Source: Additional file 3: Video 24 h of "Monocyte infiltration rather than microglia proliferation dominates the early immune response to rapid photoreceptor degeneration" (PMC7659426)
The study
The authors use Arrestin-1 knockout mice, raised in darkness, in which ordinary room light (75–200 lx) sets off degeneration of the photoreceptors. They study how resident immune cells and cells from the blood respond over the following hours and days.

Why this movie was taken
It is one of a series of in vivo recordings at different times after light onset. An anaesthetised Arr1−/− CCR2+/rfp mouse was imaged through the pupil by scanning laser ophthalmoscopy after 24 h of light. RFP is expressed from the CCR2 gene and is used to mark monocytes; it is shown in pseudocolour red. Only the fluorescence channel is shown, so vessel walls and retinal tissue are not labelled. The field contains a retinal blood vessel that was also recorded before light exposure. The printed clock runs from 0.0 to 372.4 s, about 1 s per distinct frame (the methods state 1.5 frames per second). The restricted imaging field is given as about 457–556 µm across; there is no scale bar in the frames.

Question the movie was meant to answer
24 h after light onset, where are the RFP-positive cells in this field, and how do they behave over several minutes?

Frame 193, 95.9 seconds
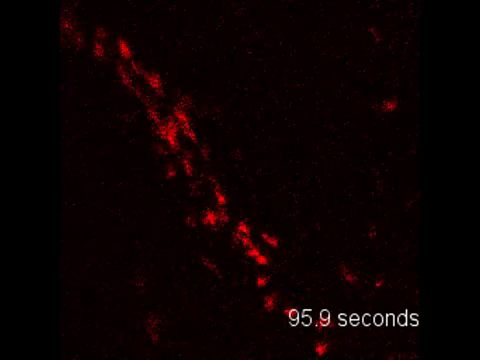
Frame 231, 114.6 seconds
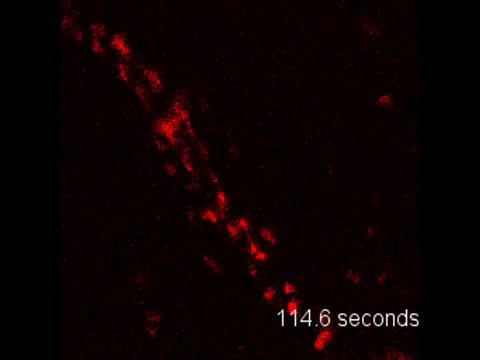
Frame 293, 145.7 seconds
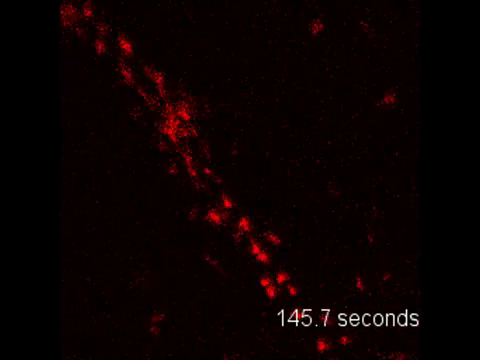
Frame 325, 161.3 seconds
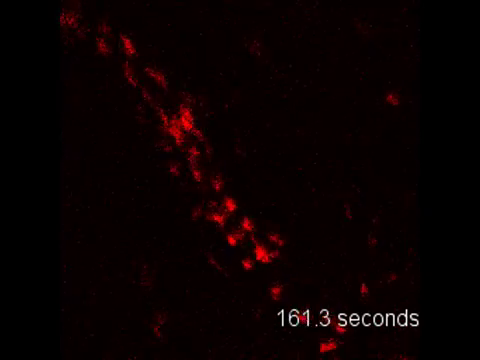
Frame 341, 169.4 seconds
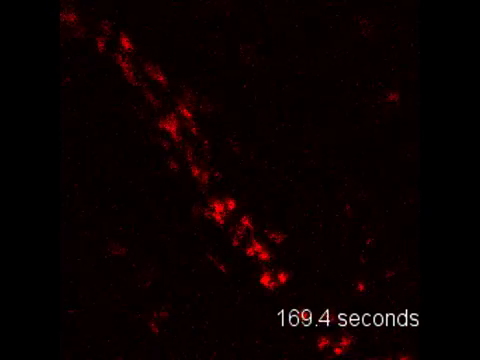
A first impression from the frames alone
An RFP-positive cell crawls upstream against the rolling traffic until it joins the pair. Frames: relative to the still thin cell beside the band, the lone cell moves steadily toward the pair from about 72 s and merges with it by about 300 s. That is tens of µm at roughly 11-14 µm/min, while rolling cells pass it in the opposite direction. Knowledge: flow cannot push a luminal cell upstream, and intraluminal crawling against flow is described for patrolling monocytes and T cells. Patrolling monocytes are mostly CCR2-low, so a CCR2-reporter cell doing this is unexpected. Inference: it could be a classical monocyte searching for an exit site, a CCR2-positive T cell, or a perivascular cell sheltered from flow.

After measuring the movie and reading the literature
One immune cell crawls upstream along retinal vessel
In a damaged mouse retina, one fluorescent immune cell crept about 33 µm along a blood vessel against the direction in which other cells rolled past it, up to a pair of anchored cells, while its neighbour crept the other way at nearly the same speed.

What cannot be tested comes first. The vessel wall, plasma and cell type are unlabelled, so this movie cannot show that the cell is inside the lumen or that it is a monocyte, and no other available movie is a fair repeat (0 of 2). What can be tested is whether one RFP-positive cell moves upstream along the vessel, and it does.

The image slides by nearly 50 pixels, so I registered it on four landmarks that agree to within about 2 pixels over the period. The lone cell then moved 33 µm toward the anchored pair between frames 145 and 531, about 10 µm/min, without a jump and along the same path tracked forward or backward. A nearby anchored cell and the thin off-vessel cell moved less than 3 µm. The best control is its neighbour: the two start side by side and part, one going upstream and the other downstream at about 11 µm/min. No drift or simple stretch does that while landmarks on both sides keep their distance. Passing cells run downstream, by their time lag on three of four stretches and in raw frames where they roll past or over the lone cell. Medians that erase passing cells show one spot reaching the pair at about 275-300 s; after frame 643 it cannot be told from the pair. Of seven band tracks that moved at least 20 µm, it alone went upstream (1 of 7).

The luminal reading is likely but unproven. The cell stays in the lane swept by rolling cells. Yet by the paper's own flow cytometry, most Ly6C-high cells in the retina at 24 h were out of reach of intravenous antibody, so a cell crawling just outside the wall is a serious rival. Intravascular CD11b+ CD45-high cells were mostly Ly6C-high, favouring a classical monocyte, but the RFP line also marks most NK cells and some T cells. 'Joins the pair' means only that it arrives there; attraction is untested.

The source paper describes adhesion, rolling and extravasation, not crawling or upstream movement. The behaviour is nonetheless known: leukocytes crawling with and against flow were filmed in inflamed mouse retinal veins, and in spinal cord vessels 20-35% of crawling CX3CR1-GFP monocytes went against the stream. One of seven is unremarkable beside that. What remains new is the reporter and the setting: a well-measured single example of a known behaviour. Plasma dye plus Ly6C, NK and CD3 labels would settle it.

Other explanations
1. Perivascular, subendothelial or vitreal-surface cell sheltered from flow: about 35%. For: about 1150 Ly6C-high cells per retina outside antibody reach against about 250 inside at 24 h; round cells lie along the vitreal surface. Against: it stays in the rolling lane and ends against the pair; neither excludes it.
2. Drift, rotation or stretch: under 3%. Stable landmark distances and opposite motion of the neighbour.
3. Different cells occupying successive stops: under 4%. Continuous kymograph and tracks, no jump, only downstream traffic to supply replacements.
4. Local flow reversed: under 2%. Rolling cells run the other way; plasma flow itself is not imaged.
5. NK cell, T cell or CCR2-transcribing Ly6C-low monocyte instead of a classical monocyte: about 35%. In this line 85-95% of NK and 5-10% of T cells carry RFP, and Ly6C-low monocytes transcribe CCR2.
6. Attraction to the anchored pair: untestable with one cell.

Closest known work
Nearest: PMC7556865 (opened): label-free imaging of mouse retina after LPS; Video 4 lists 'venous leukocyte rolling and crawling with and against blood flow direction'. Same organ, vessel type and behaviour; differs in stimulus, and that clip is unlabelled. Later than the source paper.
PMC5332504 (opened): CX3CR1-GFP+ monocytes in spinal cord vessels; about 20% (CFA, pre-disease) to 35% (peak EAE) of crawling cells move against the bloodstream, 1-2 animals per group. Earlier than the source paper; differs in tissue and reporter.
PMC5742122 (opened): patrolling monocytes move with or against flow; T cells prefer upstream.
PMC8485030 (opened): patrolling in small vessels does not depend on flow direction.
PMC10651737 (opened): review saying no work had shown monocytes migrating upstream along endothelium, in conflict with PMC5332504.
PMC2965160 (opened): limits of the CCR2-RFP reporter.
PMC10728641 (opened passages): CCR2-RFP intravital skin imaging; no crawling direction found.
Left as new: only the setting and reporter (one CCR2-RFP cell, sterile retinal degeneration).

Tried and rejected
Rejected: drift (landmark distances), hand-off between cells (kymograph, forward and backward tracks, medians), reversed local traffic (streak cross-correlation). Off-vessel cells at right were not used as landmarks because several moved by themselves (27-82 µm net), one of them 43.5 µm in the upstream sense but outside the vessel. Indecisive: overlap with passing cells as a test of luminal position; placing the cell on the Fig. 2b reflectance image, which is too coarse. Unfavourable or weak: one of four traffic stretches gave no lag peak; landmark disagreement reached 5 px in single frames; the track cannot be followed beyond frame 643.

